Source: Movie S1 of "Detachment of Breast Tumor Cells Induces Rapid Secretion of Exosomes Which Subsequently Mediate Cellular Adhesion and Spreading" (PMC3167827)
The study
The authors tag exosomes (small secreted vesicles) with GFP-CD63 in BT-549 breast cancer cells, and study their secretion and uptake and their part in cell adhesion. EDTA is the agent they use to detach cells from the dish.

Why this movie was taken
It is the control for a companion movie of GFP-CD63 cells. The cells here express GFP without the CD63 exosome tag, so green reports GFP itself. It also serves as a check on fluorescence bleaching over time. The cell line is not named in the caption; the text says epithelial, and the acknowledgements mention GFP-expressing PC-3 cells, so it is probably PC-3. Cells were plated on glass-bottom dishes for 24 hours, washed in PBS, then given 2 mM EDTA. Single-panel confocal time-lapse, 60x oil objective, 37°C; the methods give 5 s intervals and the caption up to 10 min. No clock or scale bar is visible in the frames provided. The red outline labelled 1 marks one cell's original border.

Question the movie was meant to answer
After EDTA is added, what happens to the cells' shape and to the location and brightness of their GFP?

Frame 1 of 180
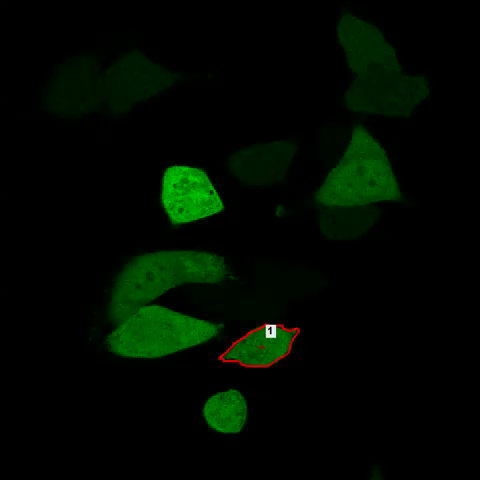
These are adherent epithelial tumour cells, probably PC-3, holding themselves spread against their own contractility. In adherent cells generally, integrins grip matrix on the glass and link it to actin, and cadherins join neighbours. Integrins need divalent cations such as Mg²⁺, and cadherins need Ca²⁺. EDTA chelates both, so the experiment asks what happens when these bonds weaken while actomyosin keeps pulling inward.

Untagged GFP is a small soluble protein that diffuses through the cytosol and can pass nuclear pores. It therefore acts as a volume marker and, without CD63, should not be directed to exosomes. Its brightness over time tests for bleaching, although rounding could also change the signal by thickening a cell or moving it through the confocal plane.

At this first frame most cells still look attached and spread: they are polygonal, triangular or elongated, with tapered corners that probably mark anchorage points, and cell 1 fills its outline. One cell below it is already round, perhaps loosely attached, dividing or an early responder. GFP fills each cell diffusely, without the bright puncta expected of a vesicle marker; the dark spots are compartments that exclude it, probably nucleoli or vacuoles. Cells differ greatly in brightness, most likely through unequal expression, with focal height contributing.

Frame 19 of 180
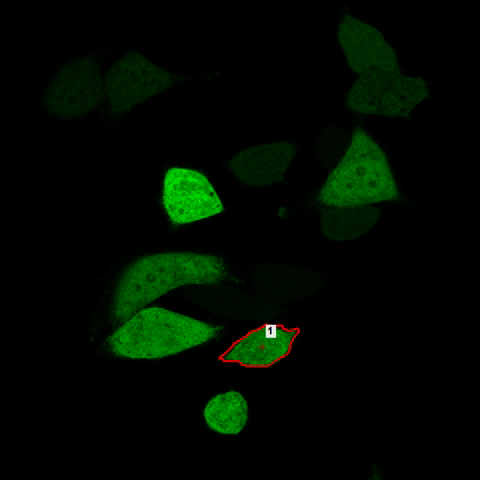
The cells hold on through most of this stretch, then change together at its very end. For nominally 80 s they nearly keep their outlines, and cell 1 still almost fills its own. This fits a lag in which EDTA strips cations from integrins while enough adhesions survive to balance actomyosin tension.

In the last two frames GFP brightens in every cell at once, by about 5-11%, while thin margins such as the bent cell's outer flank start to fade, and the whole field slips very slightly. The already round cell brightens as much as the rest and keeps its size, although it has no spread margin to pull in. The optical section has therefore probably moved up from the thin edges into the thicker cell bodies; a contraction starting in every cell in the same few seconds is less likely. The slip might mark fluid being added, but nothing in the movie reports when EDTA arrives.

Faint threads at several borders may be retraction fibres, membrane tethers left where an edge withdraws. GFP stays diffuse inside the cells, without new puncta and without dimming. The GFP-poor round bodies stand out more clearly, and their grouping in the cell interior favours nucleoli for many of them.

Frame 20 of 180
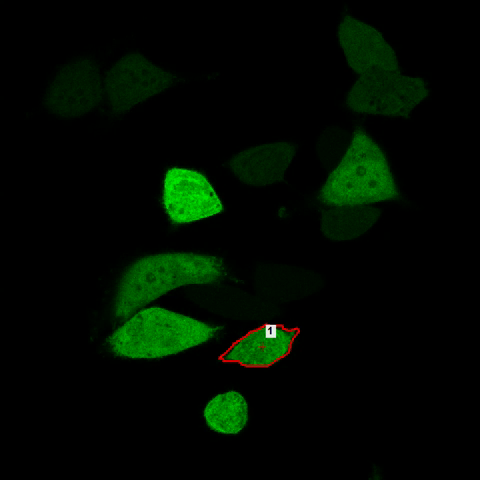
The cells make no clear change of outline over this single interval, nominally about 5 s, so their remaining anchorages still balance actomyosin tension. The triangular cell and the brightest cell keep their pointed corners, cell 1 still nearly fills its outline, and the threads at the tips of the bent cell and its neighbour stay in place. If EDTA is loosening integrins here, the loss is too gradual to show as a sudden release.

GFP does change: it brightens by about 6% in every cell, the round one included, far more than ordinary frame-to-frame variation. Cells cannot make or concentrate that much GFP in 5 s, and they would be unlikely to thicken by the same fraction together. This supports the view that the section is still rising from the thin margins into thicker cytoplasm. The slight fading along sloping edges probably has the same cause and should not be counted as retraction. GFP remains diffuse around the same GFP-poor bodies, and a rise this large hides any bleaching.

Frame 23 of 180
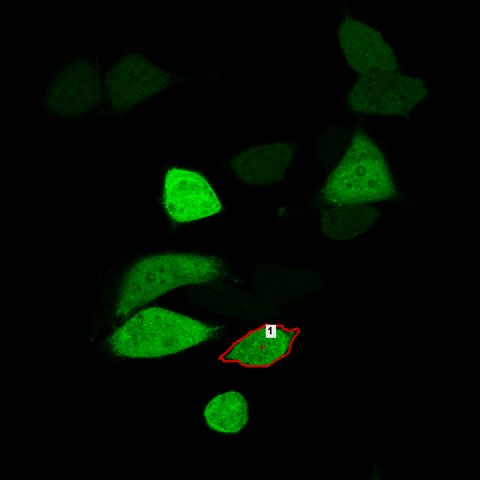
The cells appear to lose ground at their thin margins, but the loss is shared so evenly that little of it can be called true retraction. Over nominally 15 s the triangular cell's two lower corners, its apex and the edge between the corners move slightly inward, the bent cell's outer flank and lower end fade, and several dimmer cells shorten at a corner. In the same frames GFP brightens by about 10-13% in every cell, including the round cell, which keeps its size. A section climbing away from the glass would do both: it leaves thin, sloping edges behind and enters the thicker bodies. EDTA-weakened tips may also be yielding under actomyosin tension, since tapered ends concentrate traction on few adhesions, but these frames cannot separate the two. Cell 1 still nearly fills its outline.

Tiny GFP specks now show along the triangular cell's lower edge as the margin around them fades. They are probably cytosol held in retraction fibres or small folds, since this GFP has no exosome tag. The cell bodies stay diffusely filled; their brightening would mask bleaching.

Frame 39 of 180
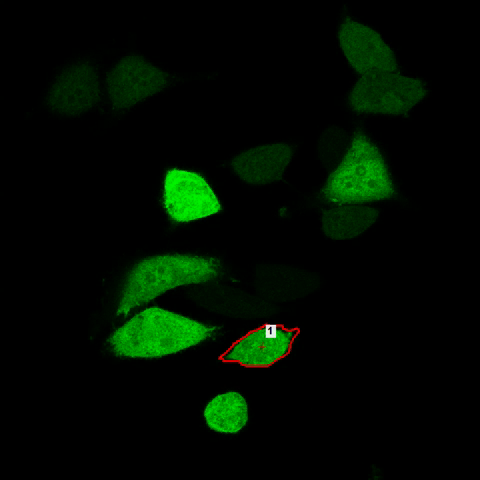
The cells finish a shared, rapid change and then settle into a slow one. Over nominally 80 s the bent cell changes most: its outer flank fades inward and its lower end is left as short prongs, almost all within the first 40 s. Membrane pulled back between surviving adhesions could look like this. However, GFP brightens by about 7-14% in every cell over the same interval, again mostly in the first 40 s and again including the round cell, so the thin flank may have dropped out of the section without being withdrawn. Nothing snaps free. Cell 1 shows only slight gaps at its tapered ends, and the round cell barely changes size.

Brightening in a cell with no margin to retract argues against thickening by retraction as the whole explanation; a rising section explains it more simply. After the step ends, the cells keep their edges almost still, which suggests that EDTA-driven yielding is slow. In HeLa cells, EDTA likewise dismantled adhesions much more slowly than an enzyme did, and rounding needed ROCK, the kinase that activates myosin contraction (PMC10165398).

GFP remains diffuse. The specks along the triangular cell's lower edge stay in place, consistent with cytosol held in anchored membrane remnants.

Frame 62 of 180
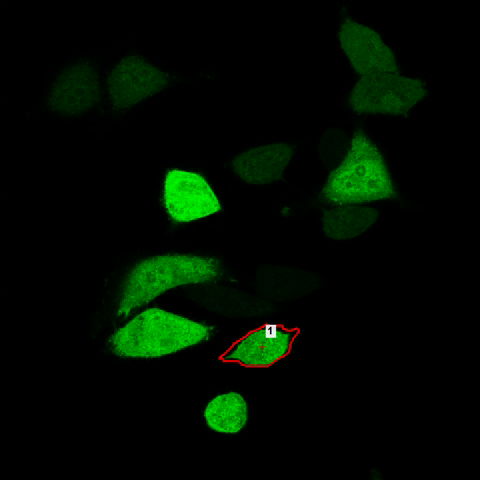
The cells now begin a slow, piecemeal withdrawal that differs from cell to cell, and over nominally two minutes none lets go. Cell 1 yields most: it loses about 7% of its area, pulling back from both tapered ends of its original border and slightly from the flank above the lower tip. The cell below the bent cell follows, losing about 4% as its pointed end gives up much of its wispy fringe while its broad body keeps its shape. This supports the idea that traction concentrates at the tips, where EDTA-weakened integrins probably fail first. Unequal timing also marks this as true retraction, unlike a focus change that trims every margin together. The bent cell's prongs persist at its lower end.

The specks along the triangular cell's lower edge are still there and have hardly moved. They are probably cytosol in anchored folds or fibres, because a freely diffusing protein has no other obvious way to stay concentrated at fixed points.

Elsewhere GFP stays diffuse and rises only slightly, with no dimming. The already round cell brightens by a few per cent as its section shrinks by about 3%, so bleaching still appears minor.

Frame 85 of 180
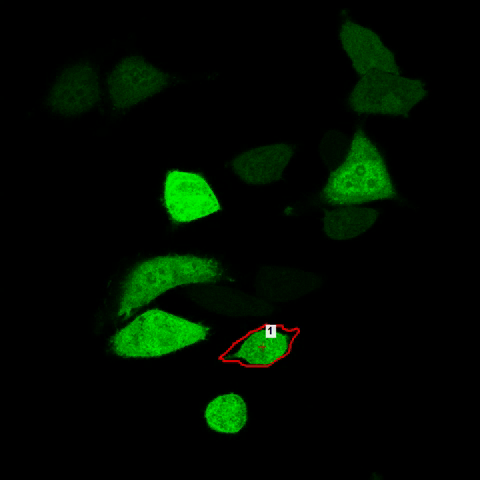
Cell 1 is now rounding up ahead of its neighbours, as its contractile cortex gains on its failing anchorages. Over nominally two minutes its body pulls further from both tapered ends of the original border, and the gap now extends along the upper flank toward the lower tip. A thin GFP-filled tail still reaches toward that tip, so the body has withdrawn gradually while a remnant, probably a tether on surviving adhesions, stays behind.

Two other cells yield more slowly. The cell below the bent cell loses about 5% of its area as its pointed end draws back, and the outer member of the touching pair beyond the triangular cell narrows by about as much. The triangular cell and the brightest cell barely change shape, and the bent cell keeps its prongs. Such unequal timing under the same EDTA suggests that cells differ in adhesion strength or contractility, rather than a focus shift trimming every margin.

GFP stays diffuse in cell 1's body, with no obvious puncta or shed bright material. The round cell and the still-spread cells are as bright as before or slightly brighter, so bleaching remains slight.

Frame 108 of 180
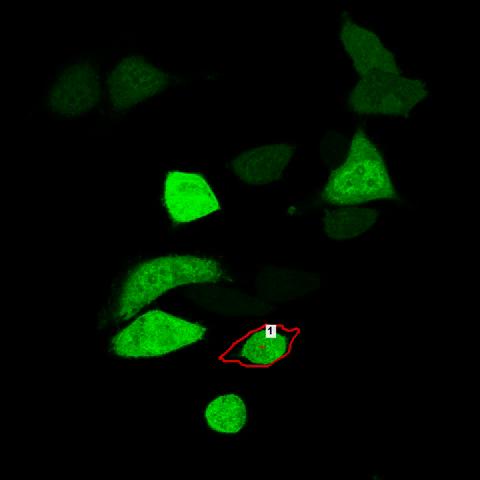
Cell 1 keeps rounding up, gradually and faster than its neighbours, with its cortex drawing cytoplasm out of the last tapered extension. Over nominally two minutes it loses about a tenth of its area and its body moves further from the lower tip of its original border, while the broad base of its tail narrows to a faint thread. The thread thins without a visible snap, so cytosol is probably flowing back into the body while the membrane stays tethered by a few surviving adhesions.

The cell below the bent cell shortens slightly at its pointed end, but the brightest and triangular cells hold their corners, so their anchorages still resist contraction. Beyond the bent cell's prongs a pale, GFP-filled sheet becomes easier to see. Its lower end was therefore probably never fully withdrawn; a thin part stayed spread near the glass and is now either thickening or coming back into the section.

Cell 1 covers less area without becoming clearly brighter. If rounding moves its volume upward without concentrating the cytosol, a section through an already thick body should report similar GFP brightness. GFP stays diffuse, and the round cell shows no dimming although its section shrinks by about 5%, so bleaching remains slight.

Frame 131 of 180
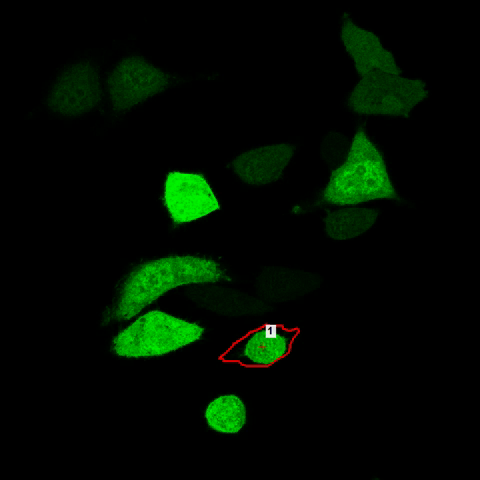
Cell 1 is nearing a rounded shape, and its retraction has slowed. Over nominally two minutes its body draws in only slightly more on the tail side, and the thread toward the lower tip fades to a trace. Little spread margin is left to pull in, so cortical tension now probably acts on an almost compact body.

The cell below the bent cell shortens a little at both ends, still without snapping free. The bent cell's pale sheet draws in slightly at its outer edge while GFP begins to fill the notches between the prongs, as expected if retracting cytoplasm piles up and thickens there. The triangular cell keeps its corners, but a small GFP-filled body beyond its left corner creeps steadily toward it, with a faint strand between them. This is probably the swollen end of a thin process being reeled in after its anchorage loosened. It looks far too large to be an exosome, and the strand suggests it is still continuous with the cytosol rather than shed.

GFP stays diffuse in the cell bodies. The round cell, which has no spread margin to lose, shows no dimming although its section shrinks by a few per cent, so bleaching remains slight.

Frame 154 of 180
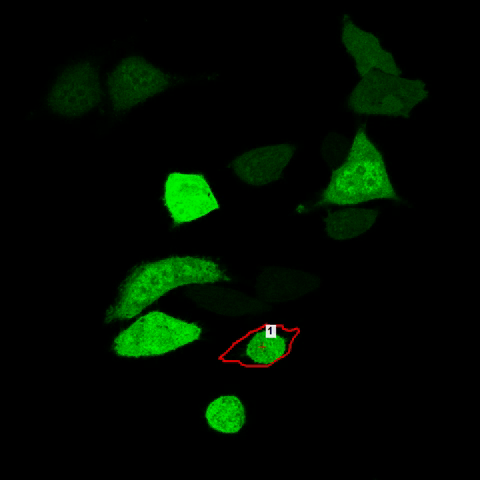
The system has slowed to a creep: over nominally two minutes the cells yield mainly at their tips and none detaches. Cell 1 is almost fully rounded and trims only a sliver more from its tail side, so it probably has little slack left to pull in. The cell below the bent cell blunts its pointed end further. The brightest cell keeps its corners, so many adhesions still resist EDTA.

The bent cell's lower end does two things at once: the outer edge of its pale sheet edges inward, while GFP fills the sheet and erases the gaps between the prongs. A thin anchored margin that shortens while its cytosol is retained should thicken and brighten in this way; a section settling back toward the glass could add to it.

The small GFP-filled body beside the triangular cell edges closer again, and the strand joining it to the corner now looks fuller. This strengthens the view that it is a swollen process being reeled in, its cytosol still continuous with the cell.

GFP remains diffuse in the cell bodies, with no sign of release. Neither the round cell nor the still-spread cells dim noticeably, so bleaching remains slight by eye.

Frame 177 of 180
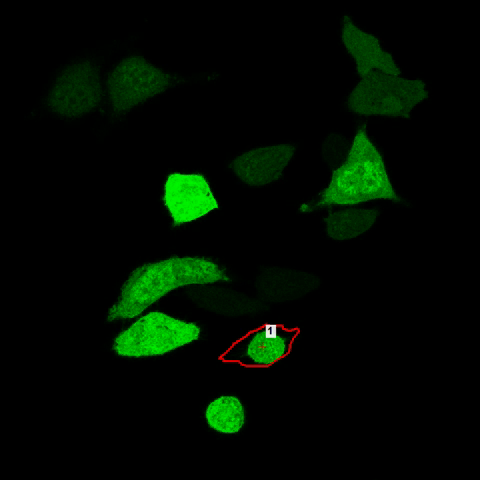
The cells are still attached late in the movie and still giving way by a few per cent, so contraction keeps a slight edge over the surviving adhesions. Over nominally two minutes, cell 1 loses another sliver on its tail side, the cell below the bent cell blunts its pointed end slightly, and the outer member of the pair beyond the triangular cell narrows a little more. The bent cell's sheet draws in its outer edge while its base fills further with GFP. The small GFP-filled body beside the triangular cell edges closer along a thicker, brighter strand, further supporting a process being reabsorbed.

The GFP-poor bodies remain visible in the triangular cell and the distant dim pair. In the triangular cell they sit inside a region brighter than the surrounding cytoplasm, which fits nucleoli in a GFP-filled nucleus.

GFP stays diffuse and inside the cells, without visible release. The round cell's section shrinks by about 4% without any loss of brightness. It may be contracting further or shifting relative to the section, but neither EDTA nor repeated imaging has caused obvious GFP loss.

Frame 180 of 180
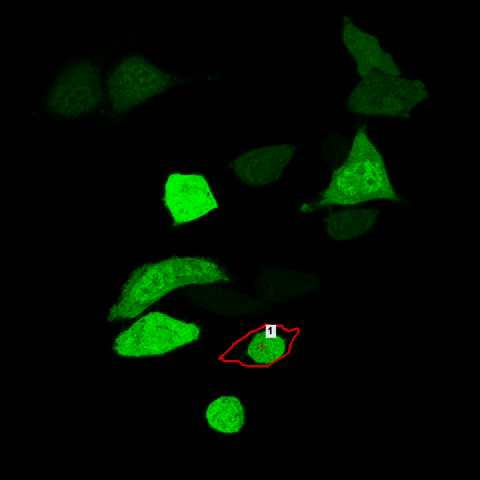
The cells did not visibly change shape over these last nominal 15 s, so their remaining adhesions still balance contraction on this time scale. The brightest and triangular cells keep their corners, the bent cell keeps its pointed upper end, and cell 1 stays compact inside its original border. The small GFP-filled body also holds its place beside the triangular cell, as expected if its process is reeled in too slowly to show over so few frames. The GFP-poor bodies inside the cells look the same, so nothing suggests that the nuclei or nucleoli are being disrupted.

By the end, EDTA exposure has come with marked rounding of cell 1, from an outline about twice as long as wide to one only about a quarter longer than wide, and slower shrinkage of most others, with no cell seen to detach. GFP remains diffuse and inside the cells, without release of vesicle-like puncta. The round cell is clearly brighter than at the start, not dimmer, so bleaching has been smaller than whatever raised the signal.

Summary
These adherent tumour cells, probably PC-3, balance actomyosin tension against cation-dependent adhesion to the glass. EDTA should weaken that adhesion by chelation, although neither the chelation nor the tension was measured. In HeLa cells, EDTA causes slow adhesion loss and rounding that depend on ROCK (PMC10165398). Times assume 5 s per frame (nominally 15 min); the caption's 10 min would make them shorter.

The movie has two phases. Until about frame 16 the cells hardly change. Between frames 17 and 26 (about 45 s) GFP brightens in every measured cell by roughly 30-50%, while thin margins fade all round; the whole field slips slightly as this starts. The round cell takes part without losing area, so a section rising into thicker cytoplasm is the simplest cause.

Slow, unequal retraction follows. By frame 85 (about 7 min) cell 1 had drawn its body away from both tapered ends, leaving a thin tail. It was nearly round by frame 131 (about 11 min) and ended with a little under three-fifths of its original area: its long axis shortened by about two-fifths while its width hardly changed. The cell below the bent cell blunted its pointed end, the outer member of the pair beyond the triangular cell narrowed, and the already round cell's section shrank by about a fifth. The brightest and triangular cells stayed angular. No cell visibly detached.

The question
The movie partly answers the question. Cell shape is clear after the early step: cell 1 rounds up (frames 39, 85, 131 and 180), while neighbours retract less, some at their tips and some along their sides. GFP location is also clear: it stays diffuse inside cells, without visible release. A few specks at the triangular cell's lower edge lasted from about frame 21 to beyond frame 108, but stayed in place. In the companion GFP-CD63 movie, by contrast, retracting cells leave labelled remnants outside their bodies.

Brightness is less certain. Cell bodies end about 45-80% brighter than before the step, and most of the rise comes in that step. A slow rise continues afterwards, about 19% in the round cell after frame 31. No measured cell dims, so net bleaching is not detectable, but a focus change or thickening could hide some, and the brightest cell approaches saturation. Without untreated cells, the retraction cannot be assigned firmly to EDTA, and nothing in the movie shows when EDTA arrived.

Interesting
1. The bent cell's lower end faded within the shared step at frames 17-26, reappeared as a pale sheet by about frame 108, then filled with GFP while its outer edge crept inward. The fading was probably a focus effect, and the filling probably thickening of a retracting margin, but focus drifting back toward the glass could also reveal it (low confidence). Z-stacks with a membrane dye would decide.

2. A small GFP-filled body approached the triangular cell throughout, and the strand joining them thickened. It is probably a process being reabsorbed (moderate confidence), although the cell's corner also extends toward it late on. Photobleaching the body and watching for GFP recovery would test continuity; a myosin inhibitor would test whether contraction pulls it in.

3. Neighbouring cells responded very differently after the step, suggesting unequal adhesion or contractility. The difference is clear, but its cause is unknown. Traction-force imaging before EDTA, followed by staining the same cells for focal adhesions, could show what predicts rounding.

